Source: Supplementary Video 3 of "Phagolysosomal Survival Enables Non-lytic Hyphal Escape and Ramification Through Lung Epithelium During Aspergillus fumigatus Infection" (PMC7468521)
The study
The authors infect cultured human lung epithelial cells, alveolar (A549) and bronchial (16HBE), with spores of the mould Aspergillus fumigatus, and use live confocal and electron microscopy to study fungus that has been taken up by the cells.

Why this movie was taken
A membrane dye used earlier could not tell host membrane from fungal membrane, so the authors used a genetically encoded marker made only by the host cell. 16HBE cells transiently express GFP carrying a myristoylation/palmitoylation sequence from Lck kinase (green, host plasma membrane; not every cell is transfected). The fungus expresses cytoplasmic RFP (red, fungal cell interior). Culture was in MEM at 37 °C, 5% CO2, for 18 h; the exact time after infection at which filming started is not stated. Single merged panel. The printed clock runs from 0:00 to about 19:43 (read as min:s), 20 frames, so about 1 min apart. The coloured bar at lower right is a software time legend. Scale bar 3 µm.

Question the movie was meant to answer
Where is the host plasma membrane marker relative to the fungus, and does its distribution change over time?

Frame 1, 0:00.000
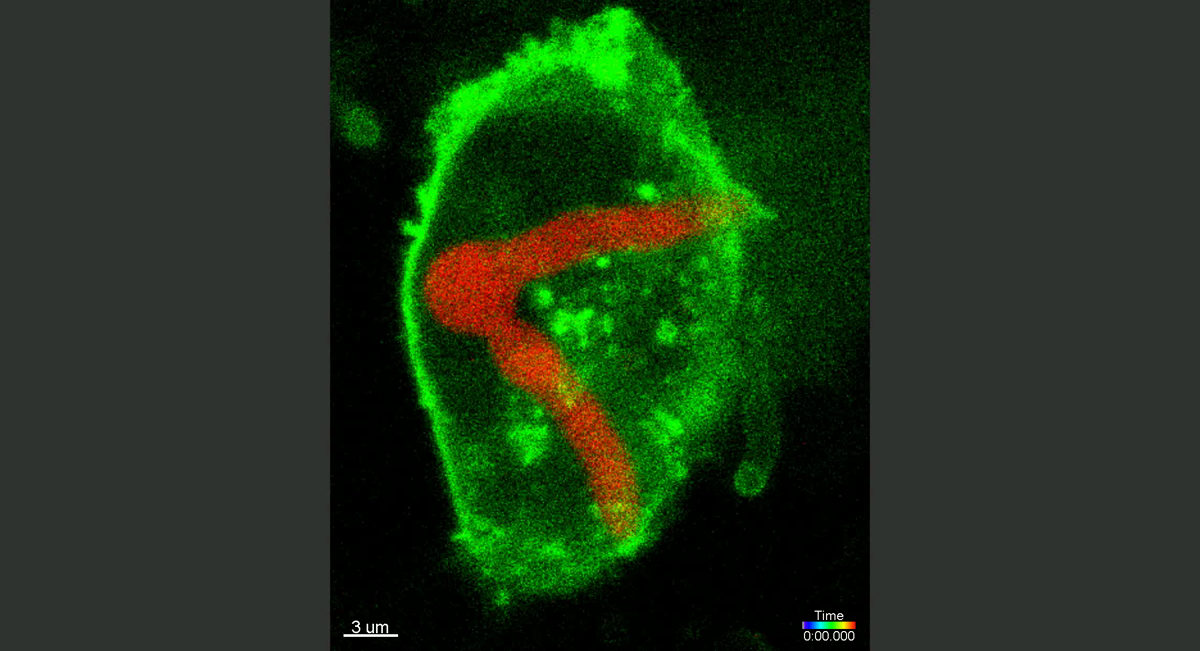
A bronchial epithelial cell holds a germinated *Aspergillus fumigatus* spore: the round, swollen conidium has put out two germ tubes, all filled with the fungus's own cytoplasmic RFP. The host makes GFP with an Lck acylation sequence, whose lipid anchors hold it in the cytoplasmic leaflet of the plasma membrane. Epithelial cells can engulf spores by wrapping them in plasma membrane, so a new phagosome should carry this marker; as phagosomes mature, membrane recycling typically removes such proteins. Because only the host makes the marker, it can show whether host membrane surrounds the fungus, and where.

At this moment the marker outlines the cell, with thicker, ruffled patches at one end, and labels scattered internal puncta, probably endosomes or other trafficking compartments. A large marker-poor area beside the fungus is probably the nucleus. No continuous marker-rich rim encloses the conidium or most of either germ tube. The host membrane may have lost the marker during maturation, or be absent or too faint to detect here. One germ tube has reached the cell border, where the marker overlaps its end and tapers to a point beyond it, suggesting that the tip is pushing the host membrane outward. The other tip also lies near the border. A single optical section cannot prove full enclosure.

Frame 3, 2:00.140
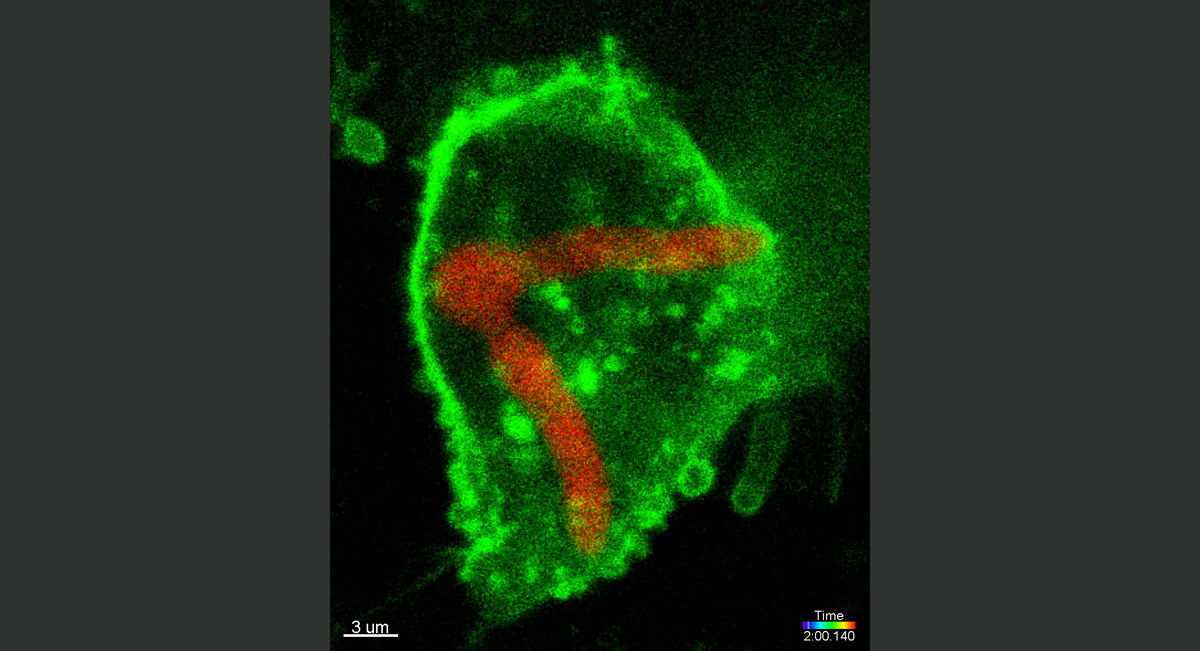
The host cell's surface and endosomes are rearranging quickly, and the germling swings inside it as one rigid body. Between 1:42 and 2:00 both germ tubes turn about 8° the same way, while the angle between them and the roughly 16 µm from conidium to each tip stay constant, so the fungus is being displaced rather than growing. Host contractility or cytoplasmic movement could carry it. The turn takes the second tip deeper into the cytoplasm, away from the border.

The germ tube touching the cell border no longer has a pointed membrane extension ahead of it. Its blunt tip now sits in a corner of the host outline, capped by marker, which still fits a tip pressing on the plasma membrane from inside. The thick ruffles at the nuclear end have thinned, while the opposite end is studded with small beads and one ring-shaped profile, probably blebs or folds. Much of this appears within the last 20 seconds, so a focus shift may contribute. Marker-bearing puncta have changed places, as moving endosomes would. Still, no continuous rim surrounds the conidium, so there is no sign yet of marker recruitment to a complete phagosome.

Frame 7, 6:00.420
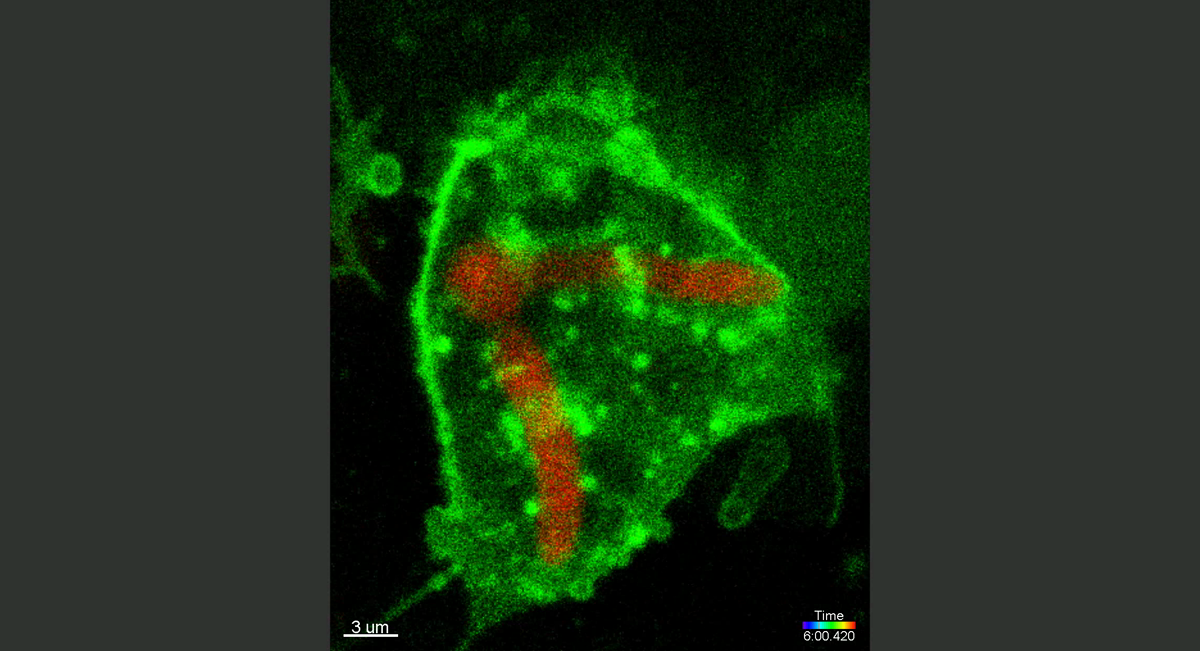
Host membrane is now gathering locally against the fungus, as discrete patches and bands, while the germling keeps turning as a rigid body, about 10° since 2:00. A small marker-bearing band lies across the germ tube that reaches the cell border by about 4:00, and by 6:00 it is brighter and spans most of the tube's width. Clumps of puncta already flanked the other germ tube at 2:00; by 6:00 marker also overlaps the tube between them, resembling a partial collar, and another patch lies against the conidium. The 5:42 image repeats the one at 4:00, so these changes could fall anywhere in the intervening two minutes.

Endosomes docking on or fusing with a marker-poor phagosome membrane could produce this, as could vesicles lying above or below the tubes; one section cannot separate them. The conidium's smaller, dimmer profile and the new marker over the presumed nuclear area suggest a focus shift by 6:00, but the first band preceded it.

The germ tubes stay about 16.4 µm from conidium to tip, without clear elongation, and one tip remains at the host border. Recruitment, if real, is local: no continuous rim has formed.

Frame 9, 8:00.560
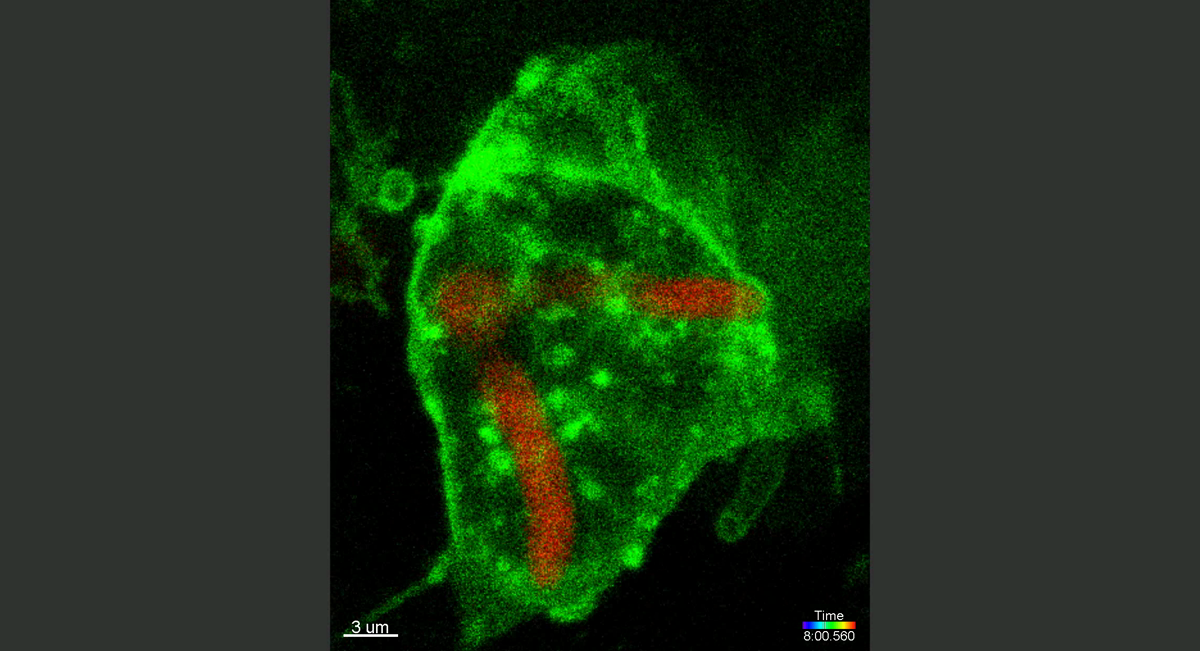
The host membrane that gathered on the fungus has largely dispersed, so those contacts look transient rather than the start of a phagosome coat. The partial collar loosens by 7:42, leaving separate puncta beside a nearly marker-free germ tube, while the band on the other tube blurs into a weaker patch. Marker beside the conidium grows by 7:42, then fades by 8:00. Endosomes passing over or briefly docking with the fungus would explain this. The dimmer conidium at 8:00 suggests another focus change, but the collar had already loosened.

The exception is the border-directed tube. At 7:42 a thin line of marker runs along several micrometres of its nucleus-facing flank and joins the cell border, then becomes hard to follow at 8:00; it may be host membrane lining one side of the tube, caught briefly in section. Marker also overlaps a short end segment of the tip in both later frames, consistent with plasma membrane draped over it, although the section cannot show whether it is sealed.

Marker thickens near the nuclear end, probably as membrane folds there. Some internal compartments now look hollow, like enlarged endosomes or macropinosomes. The germling shifts within the cell without clear elongation.

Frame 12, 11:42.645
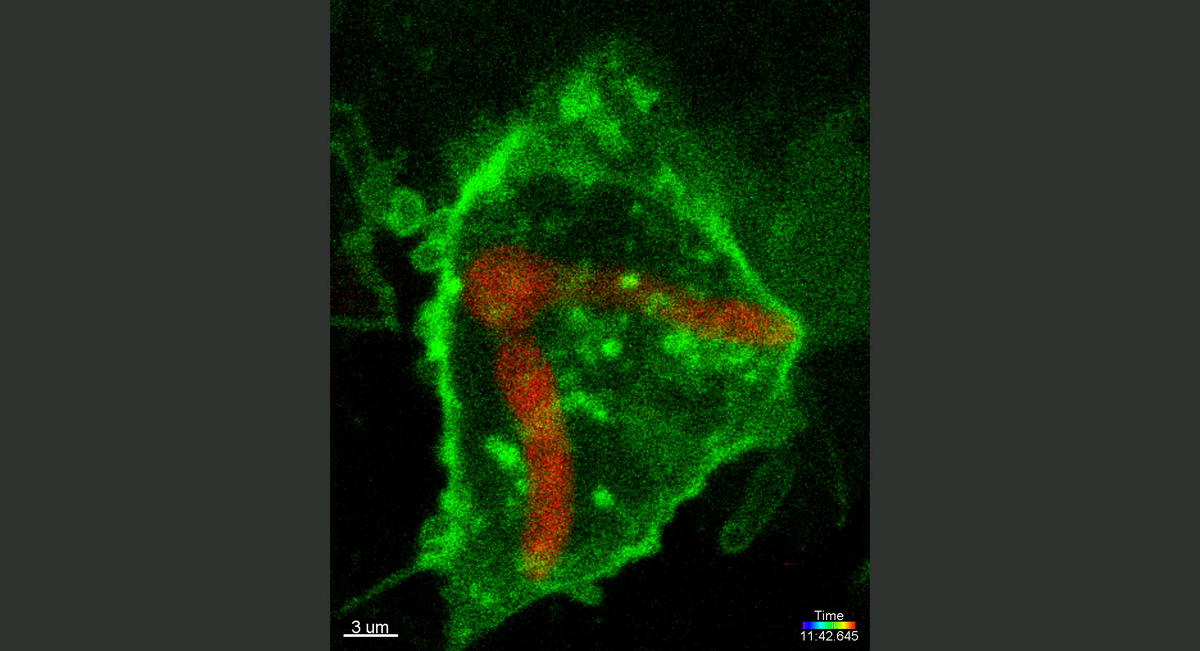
The host cell's edge draws in beside the conidium, and the germling moves the same way, toward the opposite border, while turning about 9° as a rigid body. Both happen after 10:00: the edge and the conidium each move about 1.5 µm, and the leading tip moves about 2 µm, stretching the plasma membrane ahead of it into a sharp corner. The distance from conidium to tip stays near 16.5 µm, so the fungus is displaced rather than elongating, perhaps as a stiff strut pushed by the contracting side of the host or carried by cytoplasmic movement. The retracting edge becomes beaded and gains ring-shaped profiles, consistent with slack membrane folding or blebbing.

By 10:00 the focal plane cuts more of the conidium and its connecting tube, as their abrupt recovery within about 20 seconds suggests. Even in this more favourable section, no marker-rich rim surrounds the conidium, which strengthens the case that any phagosome membrane there is marker-poor. One compact punctum stays on the border-directed tube from 9:42, and a clump remains beside the other tube, so some associations outlast the earlier transient contacts. These could be docked endosomes or vesicles in another plane.

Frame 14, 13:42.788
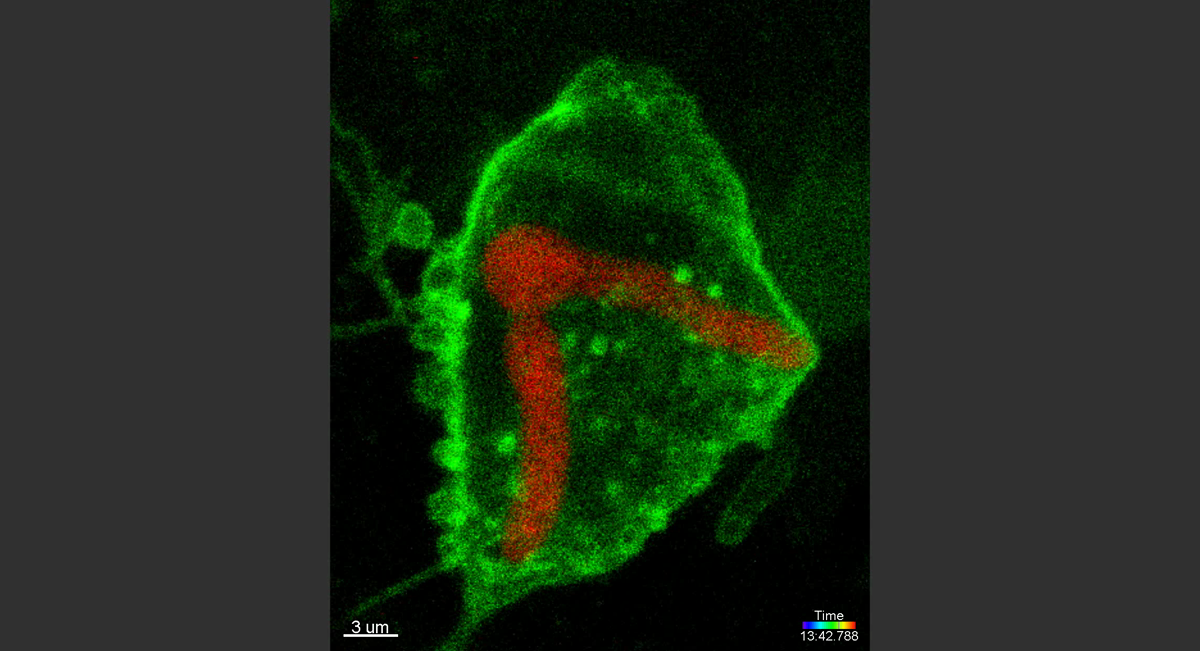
The host cell is losing most of its visible contacts with the fungus, and the germling turns as one rigid body. Both germ tubes swing the same way by roughly 7–9° with their lengths unchanged, so this is displacement, not growth. Most of the turn appears by 12:00, together with a probable focus shift that also makes the conidium bolder and the nuclear-end outline smoother, so its speed is uncertain. The leading tip still props out a sharp corner of closely apposed plasma membrane.

The punctum on the border-directed tube persists at 12:00. By 13:42 only a weak patch remains there, while two puncta sit at or beside the tube's nucleus-facing edge. The clump by the other tube dwindles to a small punctum. This weakens the idea of stable docking and favours passing endosomes, or vesicles leaving the section. The clearly sectioned conidium still lacks a marker-rich rim.

The host edge beside the conidium bears larger rounded, partly hollow protrusions, consistent with continued blebbing or folding of slack membrane.

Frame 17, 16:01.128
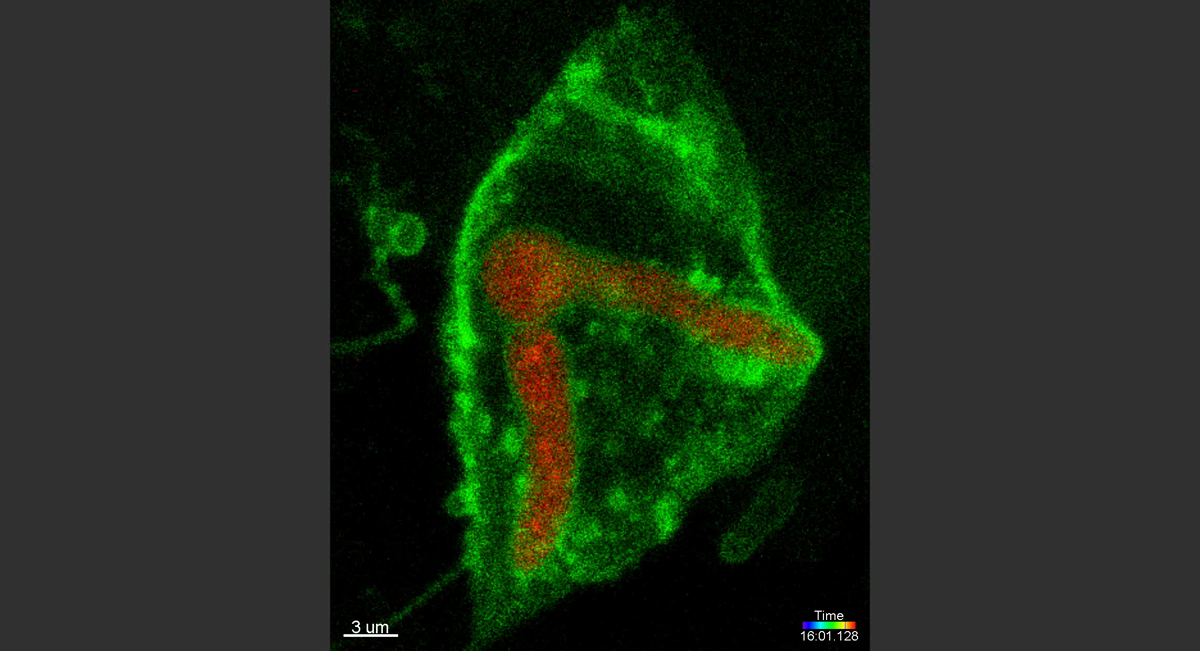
The host cell begins to line the fungus with marker-bearing membrane while the germling barely moves or lengthens. Marker first lines the cytoplasm-facing flank just behind the leading tip at about 14:00, then thickens into a dense patch roughly 2–3 µm long by 16:01, while the tip still props out the sharp corner of plasma membrane. Folded surface membrane or clustered endosomes could build this one-sided patch.

A second, finer lining appears on the deeper tube: faint at 15:42, it follows much of both flanks by 16:01 at about 1.7 times the brightness of the adjoining cytoplasm. At the same time a diffuse layer of marker covers the conidium and the adjoining tube, with a faint arc along the conidium's nucleus-facing side. This is probably phagosome membrane becoming visible, either because marker is reaching it or because the section now grazes it; the conidium is dimmer, so focus has changed too. Puncta along the nucleus-facing edge of the leading tube keep changing.

The beaded edge beside the conidium has largely smoothed, as blebs retracting would do. The nuclear end spreads about 2.5 µm, then gains a thick marker band, perhaps a ruffle or fold; most of the spread appears within 20 seconds, so a focus shift probably contributes.

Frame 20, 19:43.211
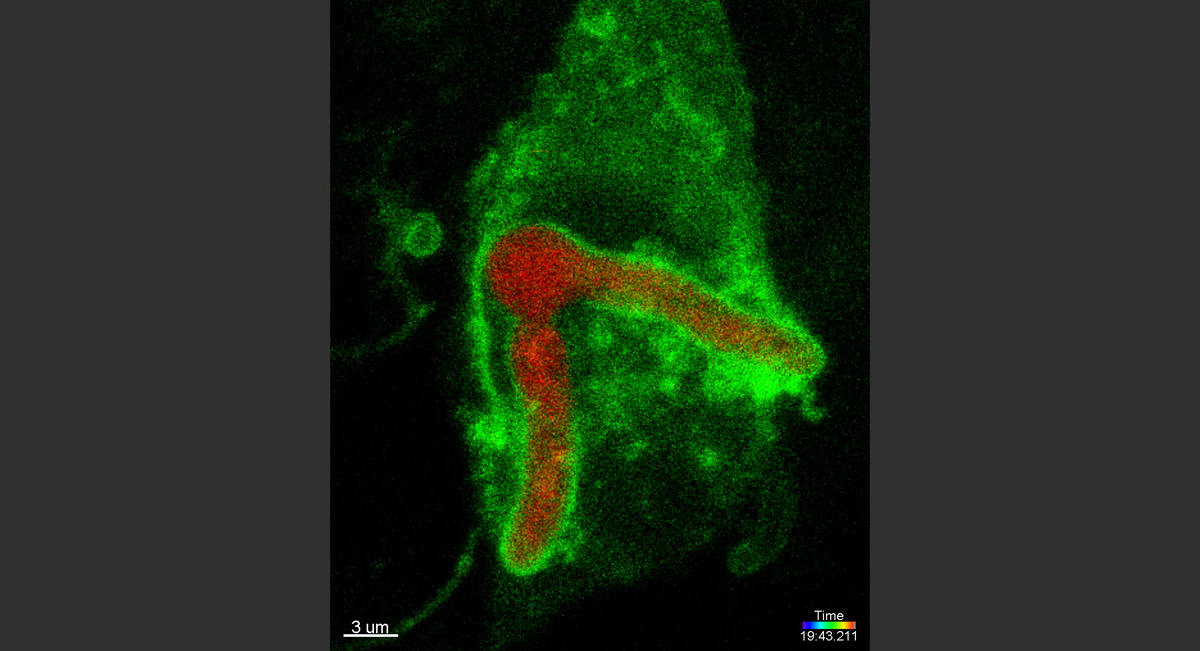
The host cell now encloses the fungus in marker-bearing membrane, which forms a sheath along both germ tubes and around most of the conidium. The faint lining of 16:01 has become clear by 17:43, when it caps the deep tip, runs up both flanks and follows most of the conidium; it then brightens further to 19:43. The deep tube's rim rises to about twice the adjoining cytoplasm and the conidium's to about 1.6 times. Only the host makes this marker, so the sheath is host membrane, probably a tight phagosome, though it could still open to the outside at the cell border.

The softened cell outline and diffuse marker over the nuclear end suggest a focus shift toward a flatter membrane, which could reveal a pre-existing sheath. Several things favour real recruitment too: the conidium is cut at about the same width as at 13:42, when it had no rim, and cell debris outside does not brighten. Endosomes could deliver the marker, or it could flow in from the surface. In macrophages a related Lyn anchor does line open phagosomes on *Candida* hyphae, although an actin cuff restricts its lateral flow (PMC5897098). The membrane mass beside the leading tip roughly doubles in length, to about 6 µm. Neither tube clearly elongates. My earlier "marker-poor phagosome" reading no longer holds at this stage.

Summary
A bronchial epithelial cell contains a germinated *A. fumigatus* conidium with two germ tubes. The host's lipid-anchored GFP follows its plasma membrane and, probably, endosomes derived from it. From 0:00 to about 14:00 the marker labels the cell border and moving internal puncta but forms no continuous rim around the fungus. Patches and a partial collar appear on the germ tubes by 6:00 and largely disperse by 8:00; later contacts also come and go. Meanwhile the germling turns as a rigid body by about 35°, mostly before 12:00, with one tip drawing the host membrane into a corner, and the edge beside the conidium draws in and blebs or folds, then smooths by 16:01. From 14:00 marker accumulates beside that tip. A faint lining follows the deeper tube by 16:01, and from 17:43 a clear, brightening sheath encloses both tubes and most of the conidium, probably as a tight phagosome membrane. Focus changes accompany several steps. The 5:42 image repeats 4:00, and the 18-second gaps show as much change as the 102-second gaps, so speeds are uncertain.

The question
Largely answered. At first the marker lies mainly at the cell border and on puncta (0:00), with only local, changing contacts on the fungus (6:00, 11:42). At 13:42 the well-sectioned conidium still lacks a rim. The lining emerges at 15:42–16:01 and strengthens to 19:43, reaching about twice the brightness of nearby cytoplasm on the deep tube. Because only the host makes GFP, this is host membrane around the fungus. The visible distribution changes, and the steady rise around a conidium of unchanged width favours recruitment. However, the section also changed, so a pre-existing sheath may have partly come into view. One plane cannot establish full enclosure or whether the compartment is sealed.

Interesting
1. The germling turns by about 35° between 0:00 and 12:00, at a constant 75° between its tubes, then nearly stops before the sheath is seen. Some of this turn coincides with the host edge moving the same way, so host contractility may push it. Rotation is fairly certain, its cause is not. Test: volumetric imaging with myosin II or microtubule inhibitors.

2. Each tube stays within about 0.5 µm of its 16.4 µm length for 20 minutes, although one tip tents the host membrane without visible rupture. Growth may be paused by confinement, host stress or imaging; macrophage phagosomes also restrict *A. fumigatus* growth (PMC10849972). Out-of-plane growth is possible. Moderate confidence. Test: compare 3D growth rates of internal and external germlings under low light, with a membrane-integrity reporter.

3. Marker builds beside the leading tip from 14:00, before it lines the deeper tube and conidium. Marker might enter the phagosome there, by endosome fusion or by opening to the plasma membrane, or the mass may be a response to mechanical stress. The order is visible, its cause speculative. Test: photoactivate the mass to follow its membrane, image endosome and actin markers in 3D, and bleach the sheath to see whether it refills from the tip.

